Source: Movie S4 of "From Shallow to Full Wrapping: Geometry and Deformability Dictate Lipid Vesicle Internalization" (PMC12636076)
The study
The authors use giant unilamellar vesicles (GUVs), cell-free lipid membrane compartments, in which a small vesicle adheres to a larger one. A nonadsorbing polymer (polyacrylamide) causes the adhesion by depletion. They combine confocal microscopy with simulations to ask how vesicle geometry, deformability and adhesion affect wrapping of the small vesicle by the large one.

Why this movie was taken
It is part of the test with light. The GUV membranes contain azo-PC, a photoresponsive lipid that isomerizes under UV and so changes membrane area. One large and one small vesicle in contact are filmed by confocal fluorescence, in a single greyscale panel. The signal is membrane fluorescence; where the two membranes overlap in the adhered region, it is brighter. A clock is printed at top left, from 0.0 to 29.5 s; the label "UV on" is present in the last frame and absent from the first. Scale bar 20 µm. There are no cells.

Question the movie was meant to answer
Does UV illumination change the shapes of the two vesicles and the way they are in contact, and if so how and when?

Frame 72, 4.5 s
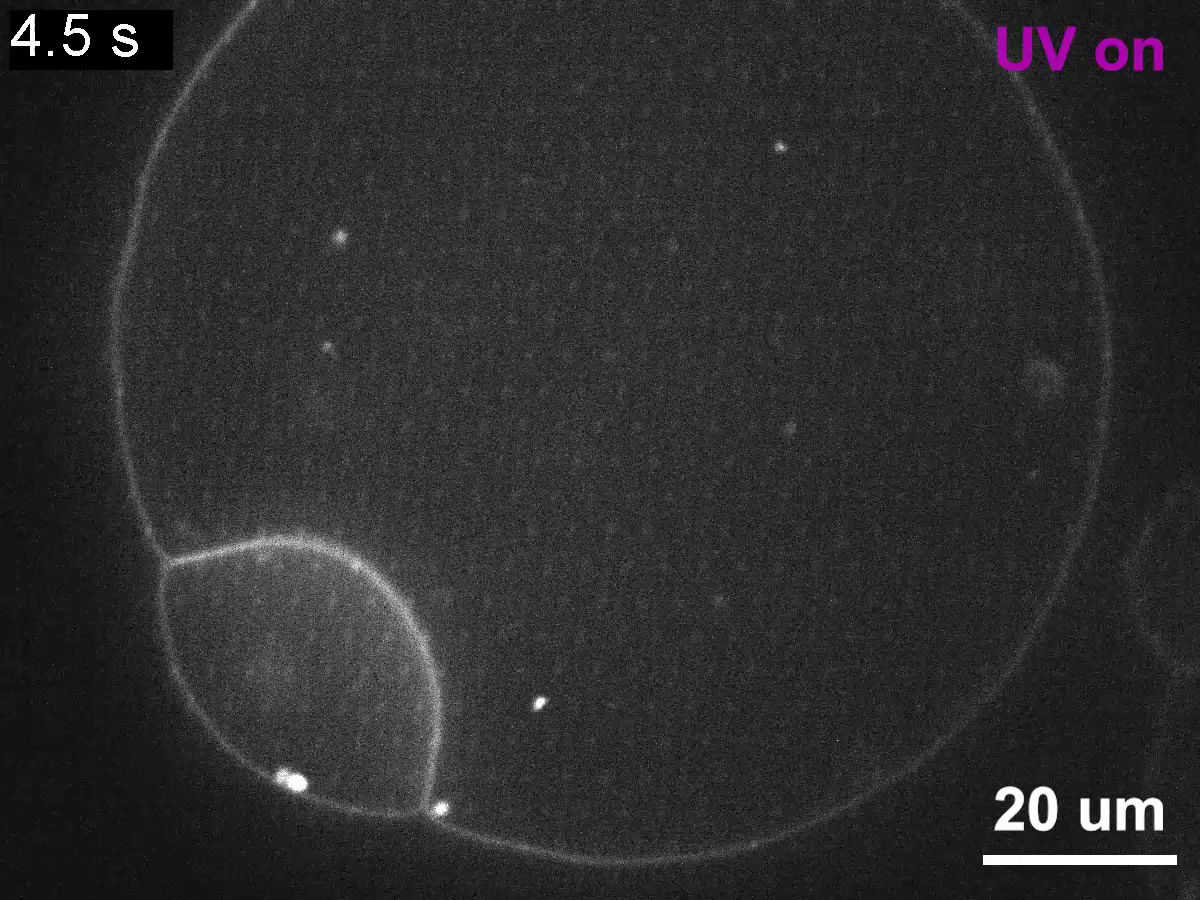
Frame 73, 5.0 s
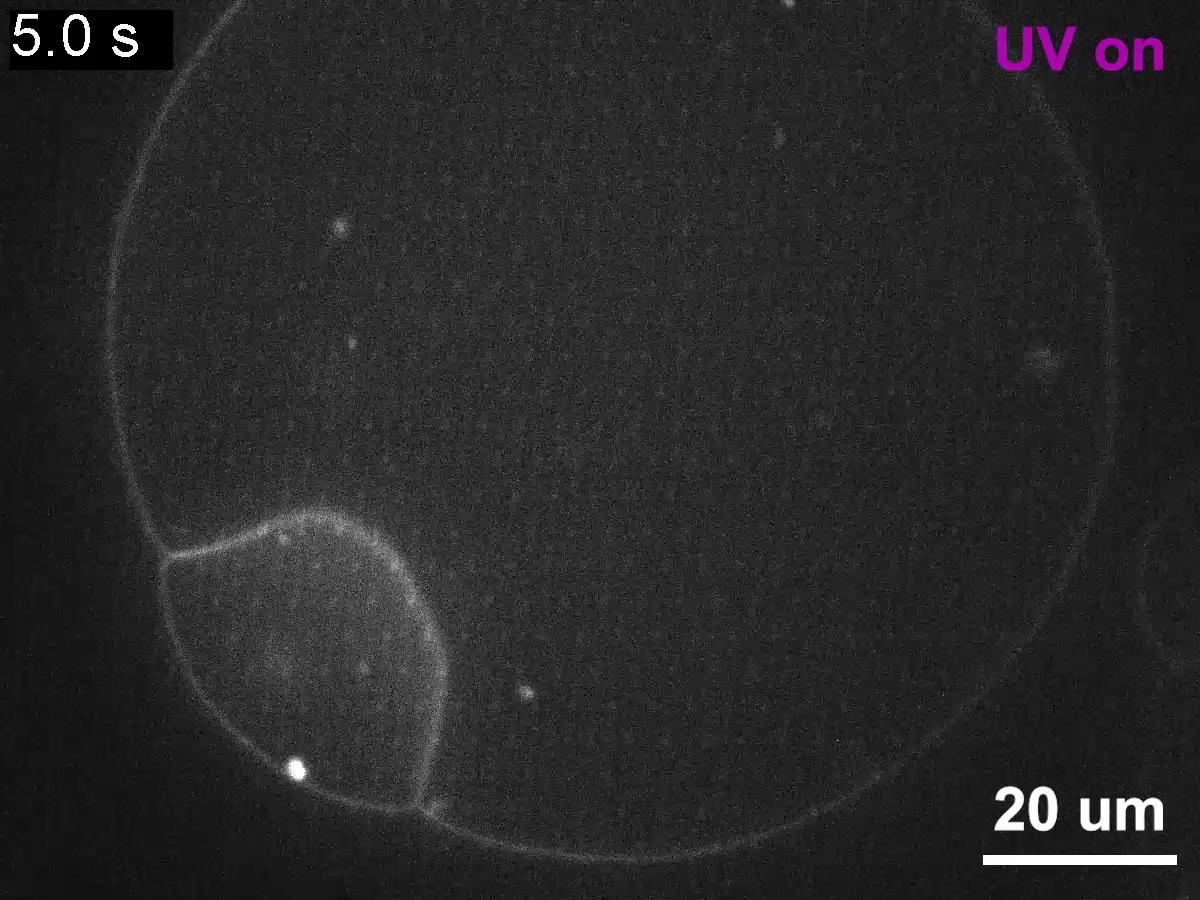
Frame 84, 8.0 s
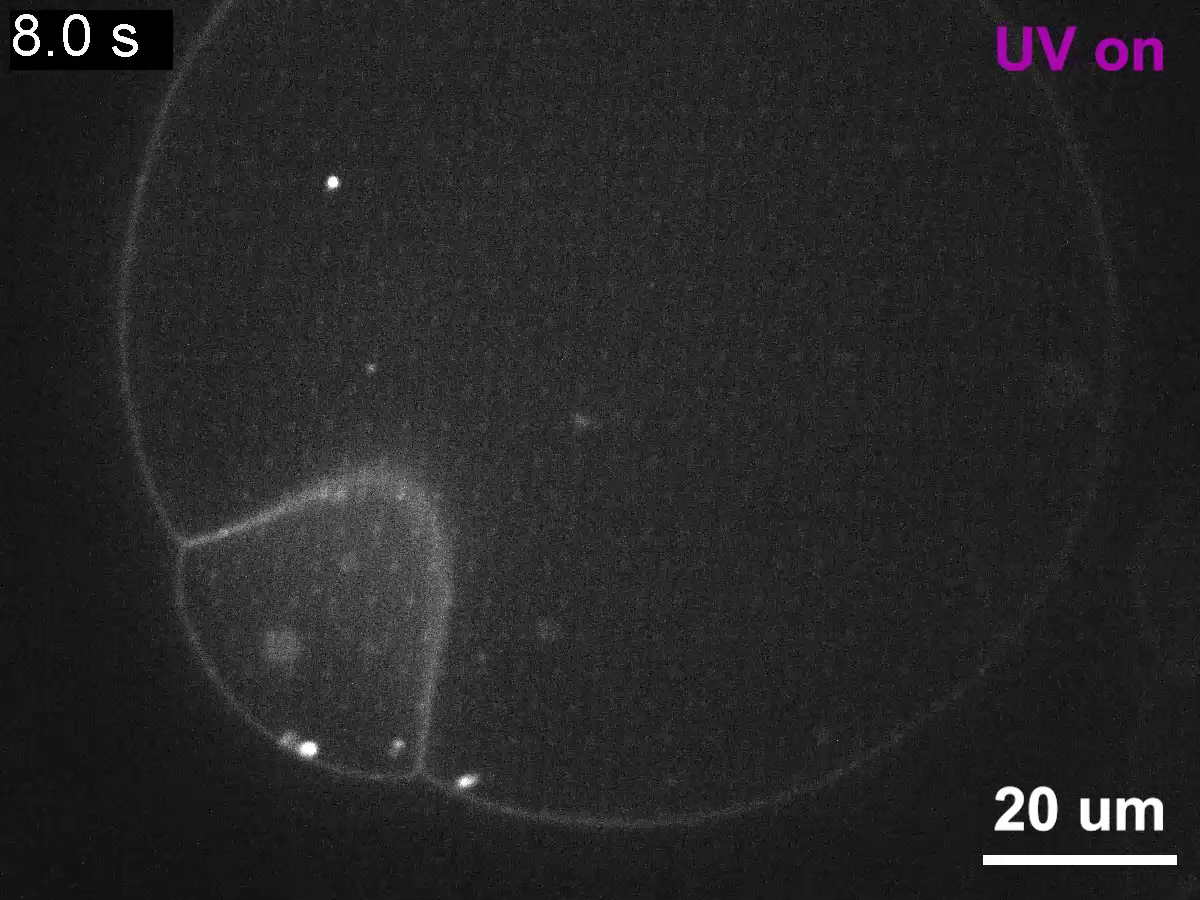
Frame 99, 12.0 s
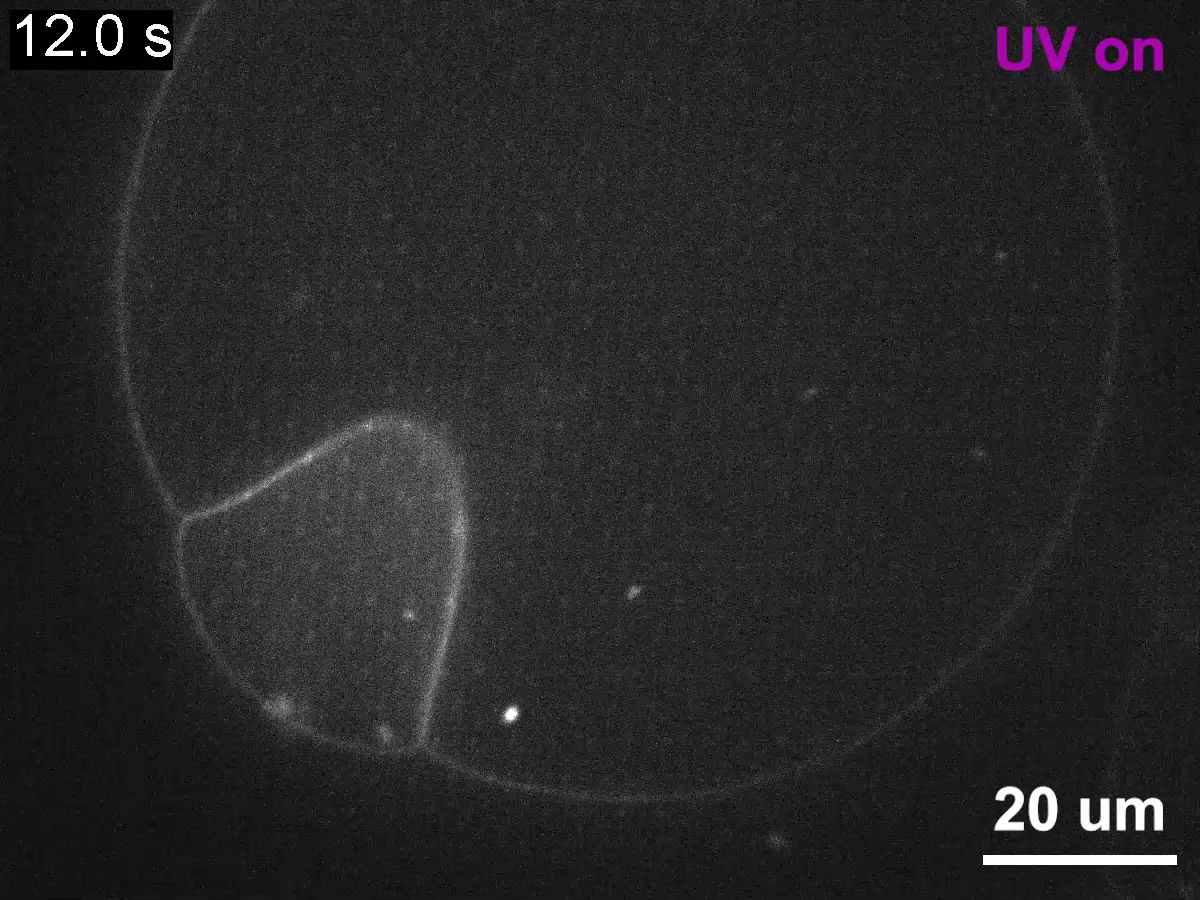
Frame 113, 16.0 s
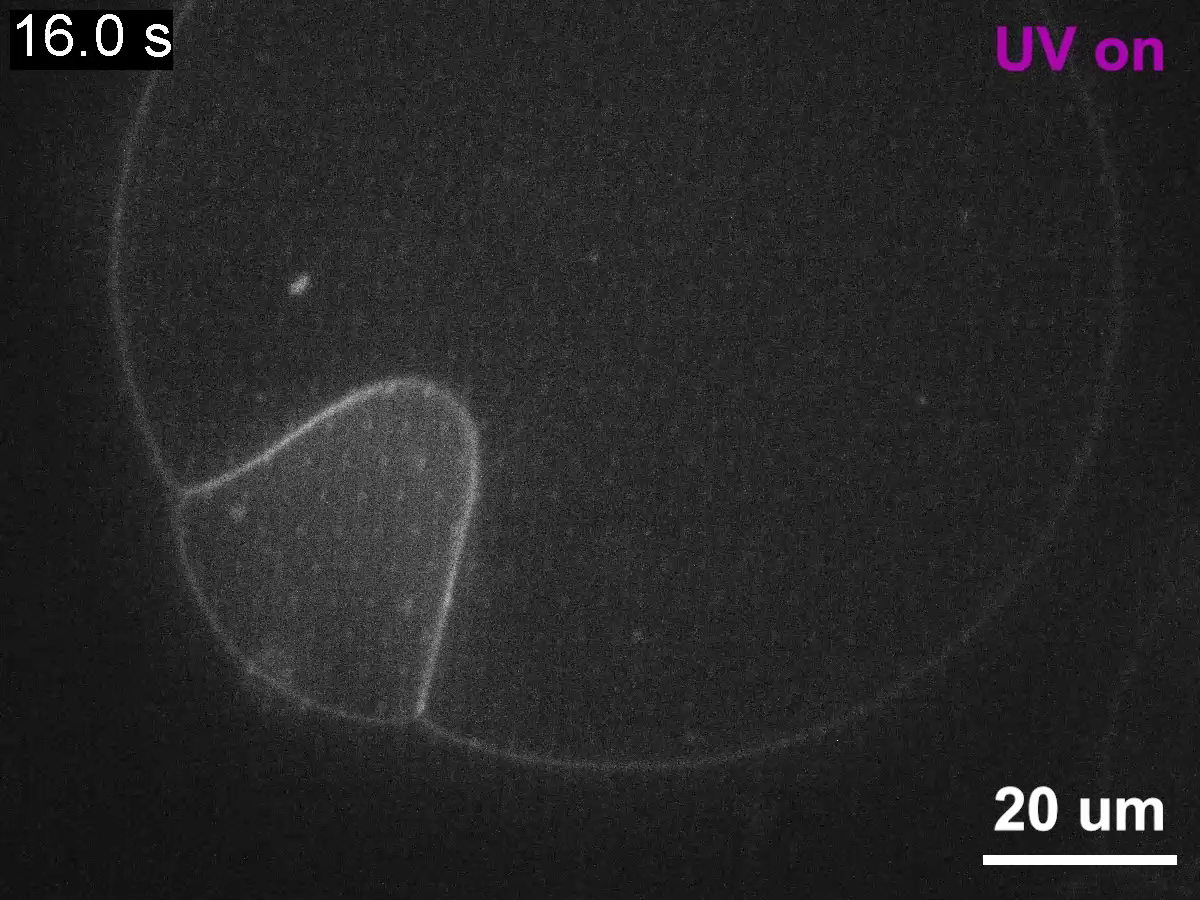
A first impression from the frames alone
The contact deepens in two phases: a burst within about one frame of UV onset, then a slower advance. The notes treat 4.5 to 5.0 s as half a second, but these are consecutive frames (72, 73). With 107 intervals spanning 29.5 s, the real gap is about 0.28 s and the printed clock is rounded. The noted 2-3 µm gain in that step is therefore roughly 7-10 µm/s, against about 1.3 µm/s to 8.0 s and under 1 µm/s afterwards. A single 5 s exponential over the whole roughly 12 µm gain would give only about 0.7 µm in one frame. The burst comes with flattening of the exposed side and no edge motion, so it looks like a volume-conserving shape jump. The slow phase probably involves edge advance, gap drainage, fluid flow or lipid drag. The burst is close to the half-second response reported for free azo-PC vesicles, which would put the slowness in the adhered contact or the large size and not in the membrane's light response.

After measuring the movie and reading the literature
Vesicle contact bulges at once, then deepens slowly
In one filmed pair of touching lipid vesicles, UV light made the contact bulge inward by about 2.5 µm within one half-second image while its edges stayed put; the edges then closed in over about two seconds and the bulge went on deepening for about ten, but in a second, smaller pair the edges moved at once.

Two adhering vesicles share a contact that bulges into the larger one. UV adds membrane area and the bulge deepens. The first reader saw a burst, then a slow advance, and gave the burst 0.28 s.

That interval is wrong. The file repeats each acquired image; 60 real images remain, 0.5 s apart, and the supplement states 500 ms per frame. Nothing is skipped between frames 72 and 73. The burst is 2.5 µm in 0.5 s, 5 µm/s.

The second UV movie speaks against part of the claim. In S5 the corners close from about 7.2 to 5.6 µm in the first changed image. A fast onset is seen in 2 of 2 pairs; an edge that waits, in 1 of 2.

In S4 the burst is real: about eleven times the pre-UV scatter. The exposed side flattened from 9.4 to 8.0 µm in that step and stopped. The corners did not approach; they closed 2.7 µm over the next two seconds. A second corner method agrees, 36.70 to 36.65 µm across the step and 33.98 at 7.0 s, although it was started near the hand picks. From 8 to 16 s depth rose about 5.5 µm while the corners closed less than 1 µm, so the long tail is not edge advance.

Whether depth itself is two-phase depends on UV onset. At 4.5 s a jump plus exponential is clearly better; at 4.25 s one exponential is nearly as good, and contour length shows no preference. The 4.5 s image has raised background, as if UV was on, but no deepening. The staggered courses are the stronger evidence.

Volume conservation across the step is plausible: revolved volume changes 3%. The same estimate later drifts by 17%, so tilt or section change may feed the tail. Brightness falls by nearly half in the step and levels, which suggests an early end of the light response; a dye effect, blur or laser setting would look alike, and the imaging laser opposes expansion.

Seen: the step, the order in S4, the fast onset in both. Untested: the cause of the slow phase, and why the pairs differ; the S5 vesicle is smaller, but size was not varied.

The paper shows stills and no time course that I found. UV-driven condensate engulfment, the nearest work opened, takes 2-9 s and is already ascribed to deformation and hydrodynamics; free azo-PC vesicles respond in 525 ms. What is left is the order of events in one pair, one section, at two images per second.

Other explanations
1) One continuous relaxation with UV on slightly before 4.5 s. For: at onset 4.25 s one exponential is nearly as good (AICc difference 1.4); the 5.5-6.0 s step is still 3.7 µm/s; contour length shows no clear second component. Against: no deepening yet at 4.5 s; exposed side and edge run on different clocks in S4. 40% for depth alone.
2) Slow photochemistry: the 561 nm imaging laser suppresses expansion, so area may keep growing; UV dose is not known. Against: brightness and exposed side settle within one to two images, but brightness may reflect dye effect, membrane blur or laser setting. 25-30%.
3) Section, tilt or focus change. For: in-section area grows 611 to about 735 µm² from 7 to 16 s with little edge motion, and apparent volume rises about 17% from 8 to 17.5 s; focus fails at 20.0 s. Against: depth is the same after refocus; similar deep shapes in repeated UV cycles (Fig. S6A). Contributes to the slow phase 40%; all of it 10%.
4) Dropped or spliced images at 72-73. Against: clock advances 0.5 s at every acquired image. Below 5%.
5) Edge lag peculiar to this pair or section. For: absent in S5. Open.

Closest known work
Nearest: PMC11187966 (opened, passages). UV makes azo-PC vesicles engulf condensate droplets; penetration depth is plotted against time (its Fig. 5), complete in 2-9 s, blue reversal under 650 ms, and timing is ascribed to membrane reorganization, deformation, hydrodynamics and displacement and not isomerization. Same: light-triggered engulfment, depth from one section, seconds-long response, and this explanation of slowness. Differs: droplet, 50 mol% azo-PC; the passages read give no two-phase fit and do not time exposed side and edge separately (the figure itself was not seen).
PMC10625111 (opened, passages): free azo-PC vesicles in an AC field, time constants 525 ms (UV) and 335 ms (blue), ascribed to vesicle hydrodynamics and membrane viscosity. Differs: no contact.
PMC12636076: the source, opened.
PMC9536078, PMC6096984, PMC10214445: seen in search results only.
Left as new: the order exposed side, edge, depth, in one event.

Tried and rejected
Template tracking of the lower corner was captured by a bright particle, so corners were re-picked by hand and checked by line intersection, whose scatter grows to 0.2-0.3 µm at 5.5, 6.0, 8.5 and 9.0 s. Large-vesicle circle radius 51.3 to 52.0 then about 51.6 µm with growing misfit: too model-dependent for area change. The pair drifts up the image; distances are taken relative to the corners. The defocused 20.0 s image was left out of fits. Traces catch on particles in single images (exposed length at 27.5 s). Rejected: 0.28 s interval, 7-10 µm/s, and "slow phase equals edge advance".

